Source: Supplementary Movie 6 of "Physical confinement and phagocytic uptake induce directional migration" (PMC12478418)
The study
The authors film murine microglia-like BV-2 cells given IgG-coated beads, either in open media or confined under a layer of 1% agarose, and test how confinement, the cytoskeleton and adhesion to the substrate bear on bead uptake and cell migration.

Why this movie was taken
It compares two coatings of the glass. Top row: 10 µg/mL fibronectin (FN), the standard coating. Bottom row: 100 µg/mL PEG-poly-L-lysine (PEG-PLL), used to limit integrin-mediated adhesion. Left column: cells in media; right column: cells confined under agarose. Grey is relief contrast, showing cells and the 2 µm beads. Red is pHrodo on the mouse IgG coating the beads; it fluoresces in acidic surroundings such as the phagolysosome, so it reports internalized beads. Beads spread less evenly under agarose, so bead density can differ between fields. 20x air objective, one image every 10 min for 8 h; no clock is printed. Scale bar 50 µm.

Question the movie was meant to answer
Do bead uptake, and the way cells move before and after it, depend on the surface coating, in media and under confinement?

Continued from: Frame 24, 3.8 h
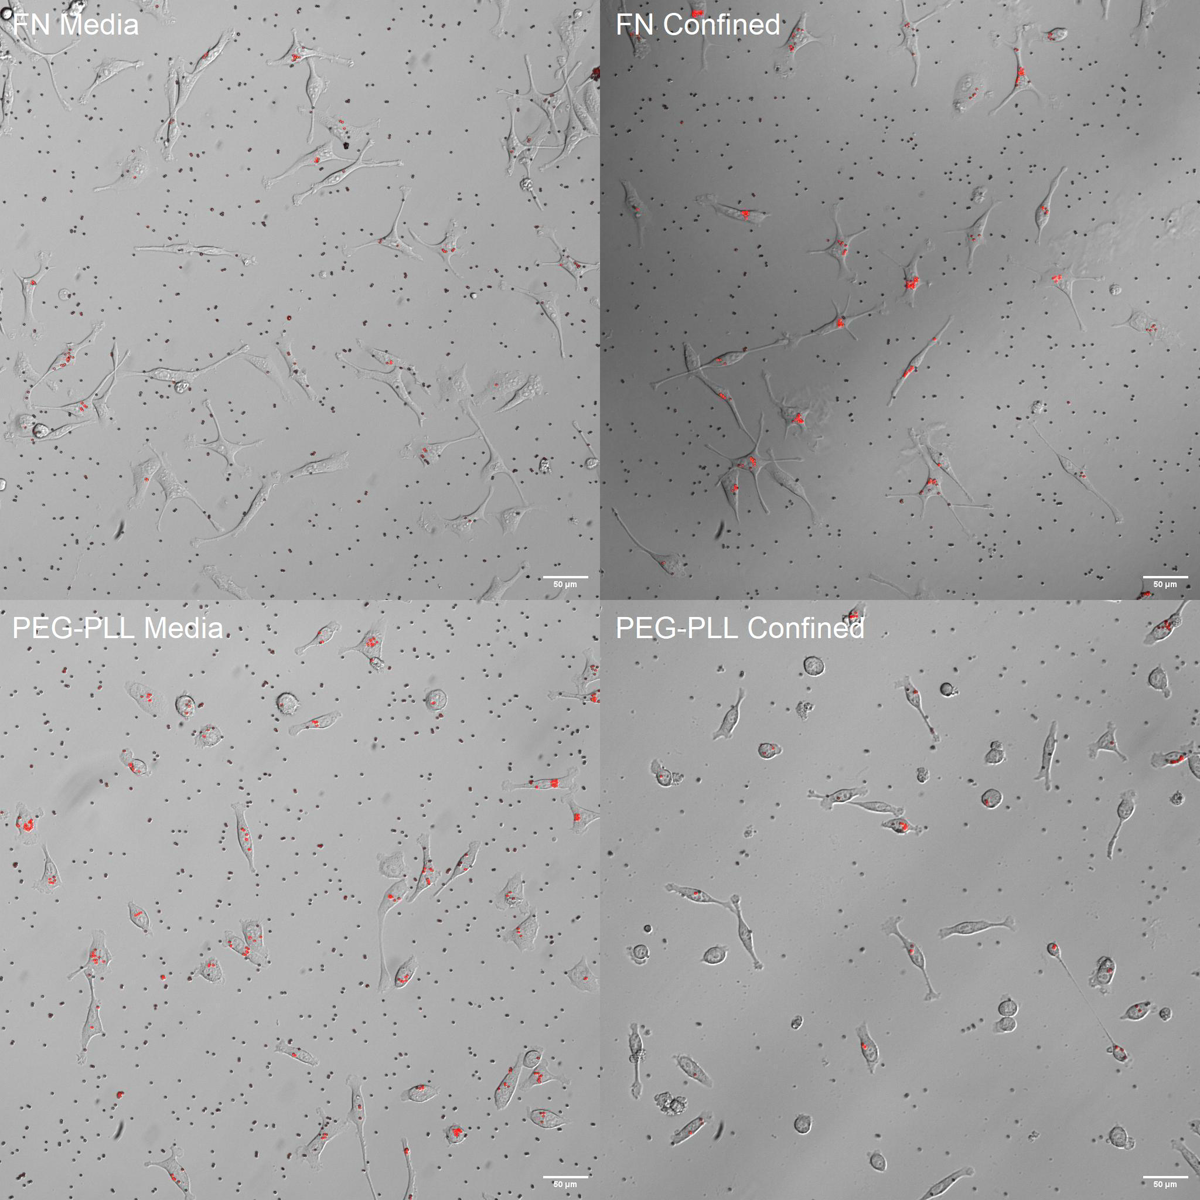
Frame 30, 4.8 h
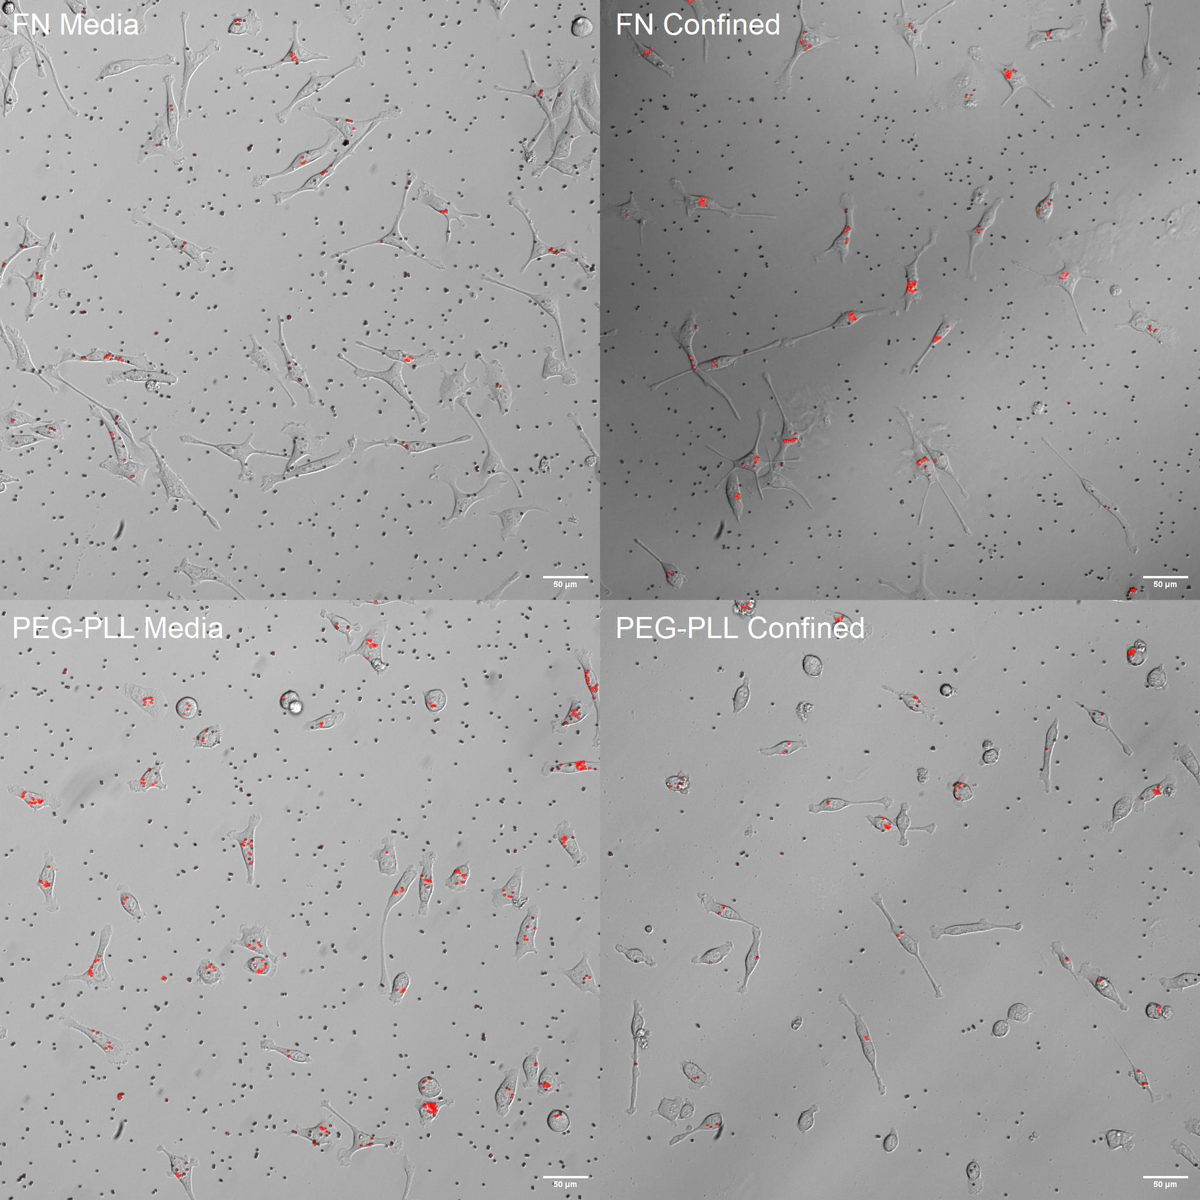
Round-up followed by re-spreading now becomes clearer on PEG-PLL, and it supports division rather than death for the confined pair. The two adjacent cells have moved apart and flattened slightly, as daughters do when they re-attach. The other blebbing cell there has also divided: it becomes two unequal round bodies by about 4.2 h, and the larger is flattening by 4.8 h. In PEG-PLL media, a round cell blebs abruptly at 4.5 h and by 4.8 h is a bright, refractile ball against a second round body that holds a pHrodo spot; this could be division or apoptosis.

Weak integrin grip still permits elongation under agarose: one loaded spindle roughly doubles in length, and several round cells draw out into spindles. The two bodies of the stretched cell each extend a protrusion of their own and keep their signal, with a faint strand still trailing between them at 4.8 h. This favours one cell tearing into two motile pieces over a simple tail; whether both have a nucleus cannot be told.

In media on PEG-PLL, one spindle contracts as its signal gathers and brightens. On fibronectin, a long spindle that was dark gains pHrodo spots, so uptake continues, while confined cells mostly keep their cargo near the body and move little.

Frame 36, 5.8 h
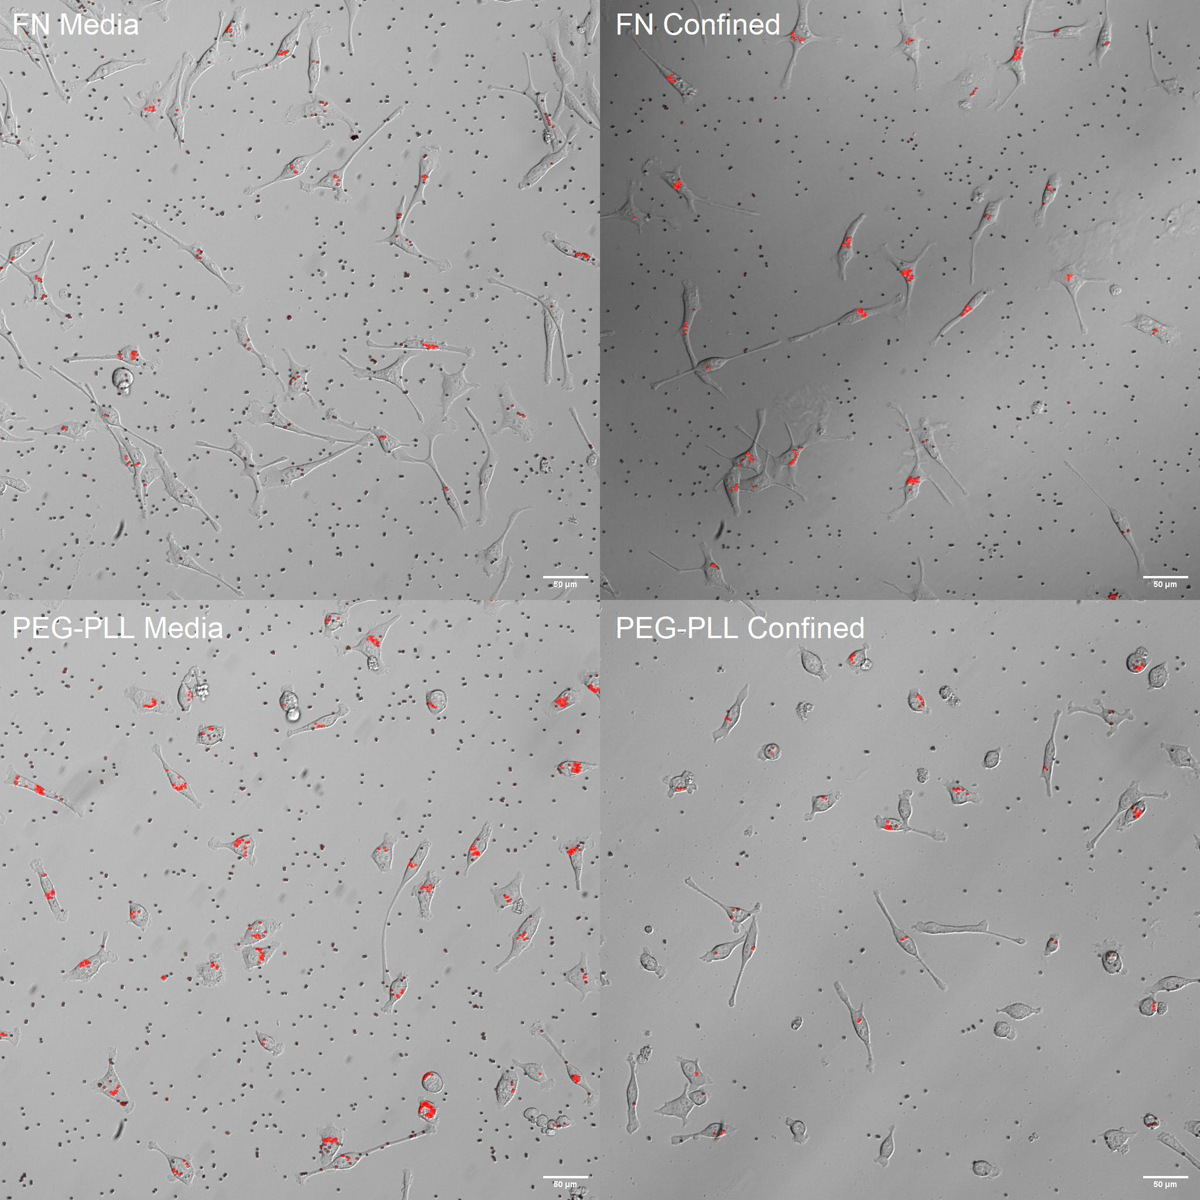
Weakly gripped cells in PEG-PLL media now show very different fates. One loaded cell, compact at first, stretches into a spindle from about 5.3 h and advances nearly 40 µm with its cargo, so it still finds traction. A round cell instead pushes out a thick, refractile extension at 5.3 h, lengthens it through 5.7 h, then by 5.8 h has collapsed it into a cluster of blebs. Cortical detachment and myosin pressure could drive this, but so could apoptosis. Another round, loaded cell does much the same from 5.0 h and breaks into at least four small round bodies, several with pHrodo signal; a failed division or fragmentation could explain it. The earlier refractile pair has not spread, but its pHrodo-positive body now extends a thin lip, so that body at least is alive.

Under agarose, one loaded fibronectin spindle shifts about 45 µm along its axis, showing that cargo-bearing cells there can travel, while most neighbours only remodel. On confined PEG-PLL, the strand of the torn cell gives way by 5.3 h: both bodies round up and one springs about 30 µm away, each keeping its signal. Several loaded spindles also shorten or round up as another extends a long process, so polarity there is short-lived.

In fibronectin media, a cell rounds up abruptly by 5.8 h, possibly entering division; its outcome is open.

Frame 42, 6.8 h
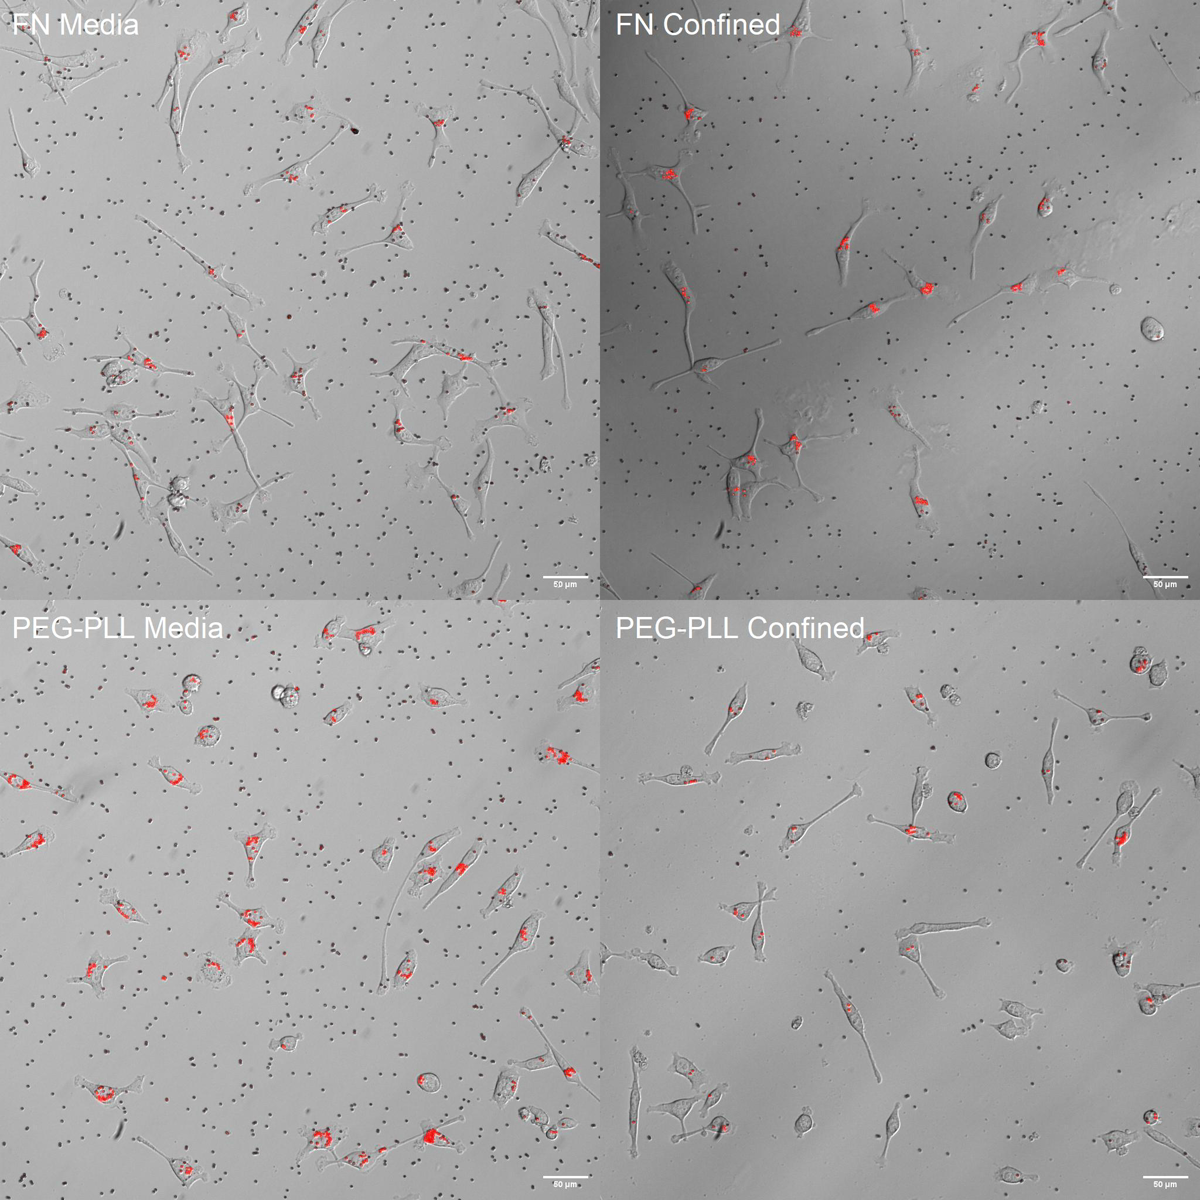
Division now best explains most of the rounding on fibronectin. In media, the cell that rounded at 5.8 h blebs, becomes two round bodies by 6.3 h and starts to flatten. A nearby spindle retracts into a ball by 6.5 h and is two-lobed and blebbing by 6.8 h, as expected of cytokinesis. Under agarose, a flat, pHrodo-positive cell balls up smoothly from 6.3 h, so it is probably entering mitosis even with a good grip, a roof overhead and beads inside.

In PEG-PLL media, the bleb cluster resolves by 6.5 h into two smooth, unequal bodies, both with pHrodo signal, and a small loaded piece between them. This could be division with cargo shared between daughters, or fragmentation. The larger body of the refractile pair keeps its thin lip and by 6.3 h holds a glowing bead clump at its edge, so it is probably a poorly attached daughter rather than a dying cell. The brightly loaded round cell spreads, so a heavy load does not prevent it.

On confined PEG-PLL, several compact loaded cells stretch back into spindles while another rounds up, so shape cycles. The confined fibronectin spindle travels roughly another 60 µm with its cargo.

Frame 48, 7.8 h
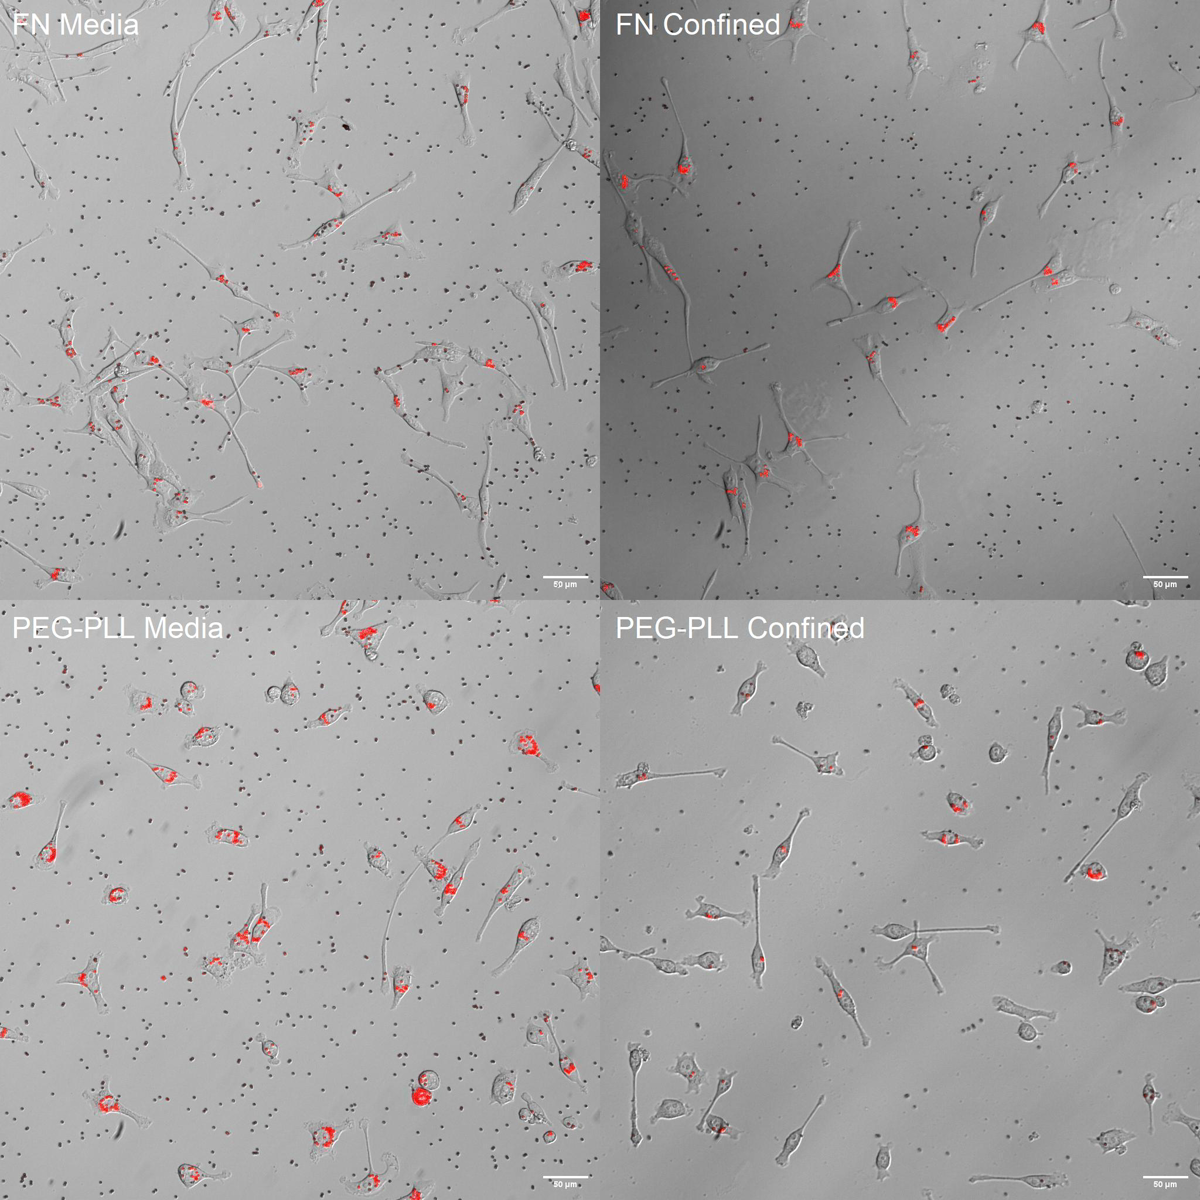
Rounded fibronectin cells divide and re-attach, and one shares its cargo. Under agarose, the smooth, pHrodo-positive round cell blebs at 7.0 h, is two adjacent cells by 7.2 h, and each daughter holds pHrodo spots as both flatten by 7.8 h. Phagosomes can therefore pass to both daughters; in other macrophage-like cells, swallowed beads are divided by chance [PMC2535564]. In media the two-lobed, blebbing cell has also flattened as two by 7.8 h.

Confined fibronectin cells also travel with cargo. Two neighbouring branched cells each shift their body and clustered signal roughly 50-60 µm, so phagosomes move with the cell body.

On PEG-PLL in media, loaded cells alternate between grip and release. One pulls in its tail abruptly around 7.3 h and stays round, while another rounds by 7.5 h, then stretches out against a neighbour. In the refractile pair, the glowing clump at the larger body's edge appears inside it by 7.2 h, so even this barely attached cell still eats, and its partner grows duller and extends a small lip. Confined PEG-PLL cells likewise cycle, one spindle rounding as another draws out a long process.

Uptake has therefore occurred on both coatings, and in media, at similar bead numbers, PEG-PLL cells carry over twice the pHrodo-positive area. The coating also affects how stably cells stay spread. In the confined fields, unequal bead supply still prevents ranking uptake.

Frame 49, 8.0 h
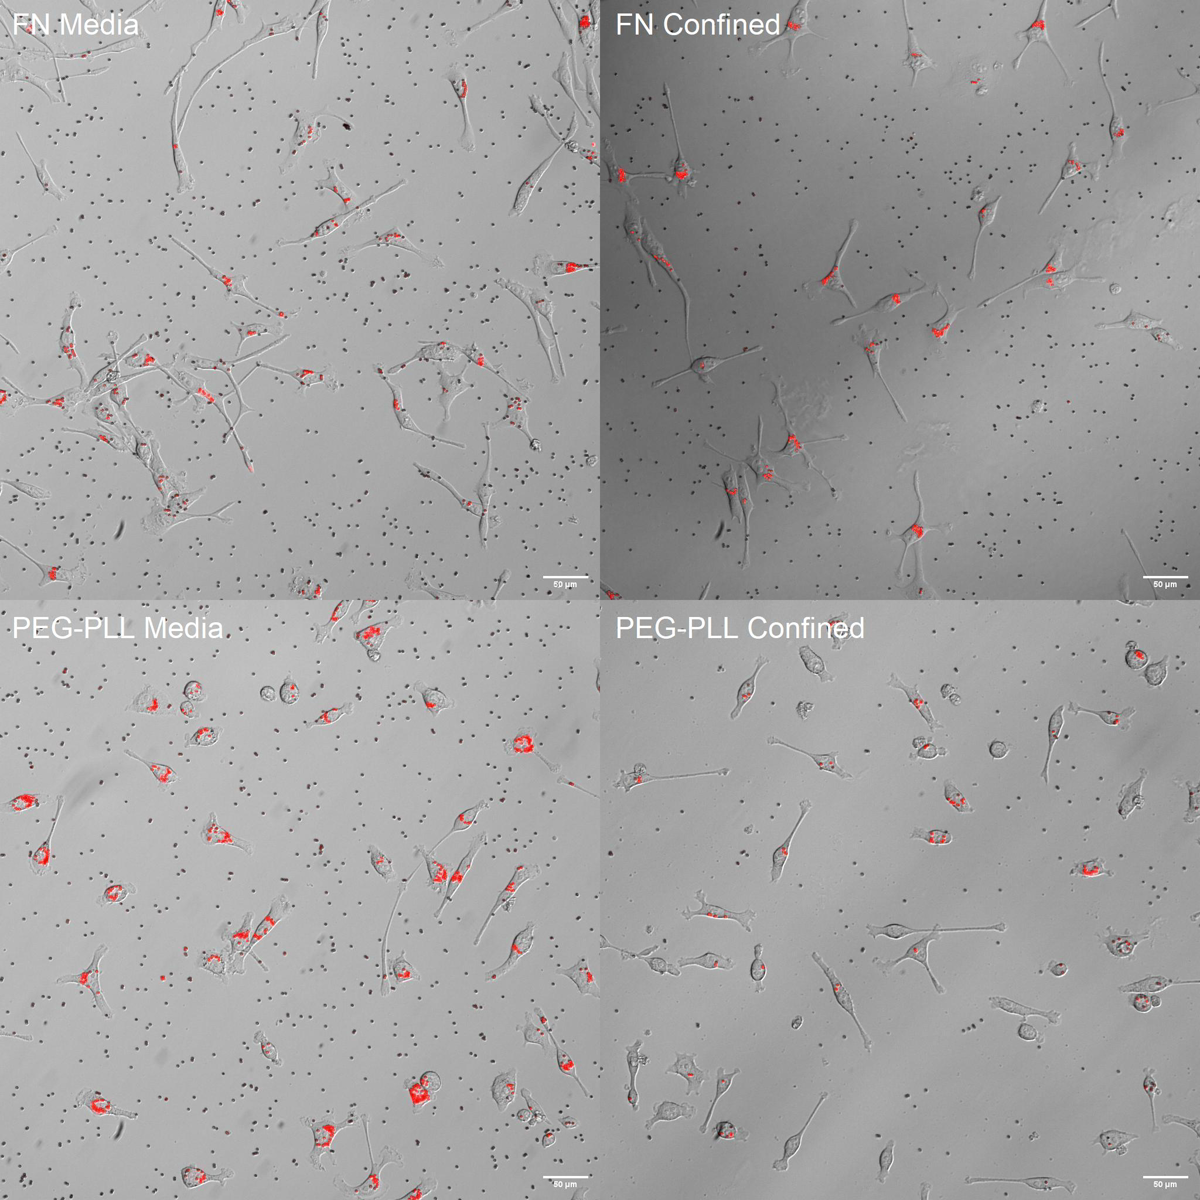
Weakly gripped cells under agarose are still losing polarity abruptly at the end. Two confined PEG-PLL spindles, each well over 100 µm long, pull in their long processes within minutes and collapse to roughly 50 µm, while their bodies barely move. Release of weak tip contacts followed by actomyosin contraction probably explains this; microtubule loss within a process, which triggers retraction in dendritic cells [PMC7265309], could do the same. A nearby round, loaded cell elongates over the same interval, so agarose does not impose one shape.

In PEG-PLL media, a compact loaded cell spreads into a multipolar shape while another draws in one end, with pHrodo signal kept in both. Fibronectin cells change less under agarose; in media, one brings its pHrodo-positive body into view where only a thin sheet lay before, fitting lamellipodium-led movement.

Overall, uptake occurs without strong integrin grip, and in media it is, if anything, greater on PEG-PLL in these fields. Fibronectin mainly stabilises extended shapes and, in media, lets loaded cells travel farther; under agarose that advantage is not evident. Bead supply still prevents comparing uptake between the confined fields.

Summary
BV-2 cells grip the glass, extend actin-rich protrusions, engulf IgG beads (presumably through Fcγ receptors) and acidify them, which pHrodo reports. At 0.0 h most fibronectin cells are spread, whereas most PEG-PLL cells are round. Uptake starts earliest in the bead-rich confined fibronectin field (0.2 h) and is evident in all conditions by 1.2 h; in media it builds faster on PEG-PLL than on fibronectin (2.2-4.8 h). Loaded cells keep remodelling, and some travel: a confined PEG-PLL cell shifts about 50 µm between 3.2 and 3.8 h, and a confined fibronectin spindle moves about 45 µm, then another 60 µm, between 4.8 and 6.8 h. Phagosomes mostly gather near the cell body, probably by microtubule transport. PEG-PLL cells elongate despite weak grip but often collapse or round up, whereas fibronectin cells keep long or branched shapes. Some rounding is division: cells become two in fibronectin media (1.2-1.3, 2.8, 6.3 h), on confined PEG-PLL (3.5, 4.2 h) and on confined fibronectin (7.2 h).

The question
The movie answers it partly. Strong fibronectin adhesion is not required for uptake. In media, with similar numbers of settled beads, pHrodo-positive area on PEG-PLL is about four times that on fibronectin from 2.2 to 4.8 h and 2.4 times at 8.0 h. This is one field per coating, and fibronectin media fields in the study's other movies differ from one another by about as much, so it shows no loss of uptake rather than a proven gain. The confined fields cannot be ranked, because fibronectin cells meet far more beads. Coating alters shape stability (0.0, 2.2, 8.0 h). It also alters travel in media: from 3.8 to 8.0 h, pHrodo clusters move a median of 41 µm net per 2 h on fibronectin (19 clusters) but 13 µm on PEG-PLL (33), with similar path lengths, so weakly gripped cells squirm without advancing. Under agarose the medians are 27 and 22 µm, not clearly different, as expected if confinement replaces adhesion. Movement before uptake was not compared; that needs tracking of unloaded cells and replicate fields.

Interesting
First, many PEG-PLL cells in media go from round to spread between 0.0 and 2.2 h. They may be depositing matrix or using adsorbed serum proteins; settling after plating could contribute. The spreading is clear, its cause is not. Integrin blockade, serum-free medium and fibronectin staining would test this.

Second, one confined PEG-PLL cell pulls itself in two. From 2.2 h its ends advance in opposite directions, each with phagosomes; a strand joins them until about 5.2 h, and after it gives way both pieces round up and persist to 8.0 h. No mitotic rounding or blebbing precedes it. Dendritic cells that cannot retract competing protrusions also rupture into moving pieces [PMC7265309], so weak grip may have let two fronts compete, but a late division bridge is not excluded. A nuclear marker with tubulin and membrane labels would show whether one piece lacks a nucleus.

Third, phagocytes pass cargo to daughters. A loaded confined fibronectin cell rounds at 6.3 h and divides by 7.2 h, and both daughters flatten with pHrodo spots, consistent with the chance partitioning of beads reported in dividing macrophage-like cells [PMC2535564]. In PEG-PLL media the outcome is less orderly: one round cell yields two unequal loaded bodies by 6.5 h and another at least four by 5.8 h, so failed division or fragmentation remains open. A histone reporter, an apoptosis dye and bead counts per daughter would settle it.

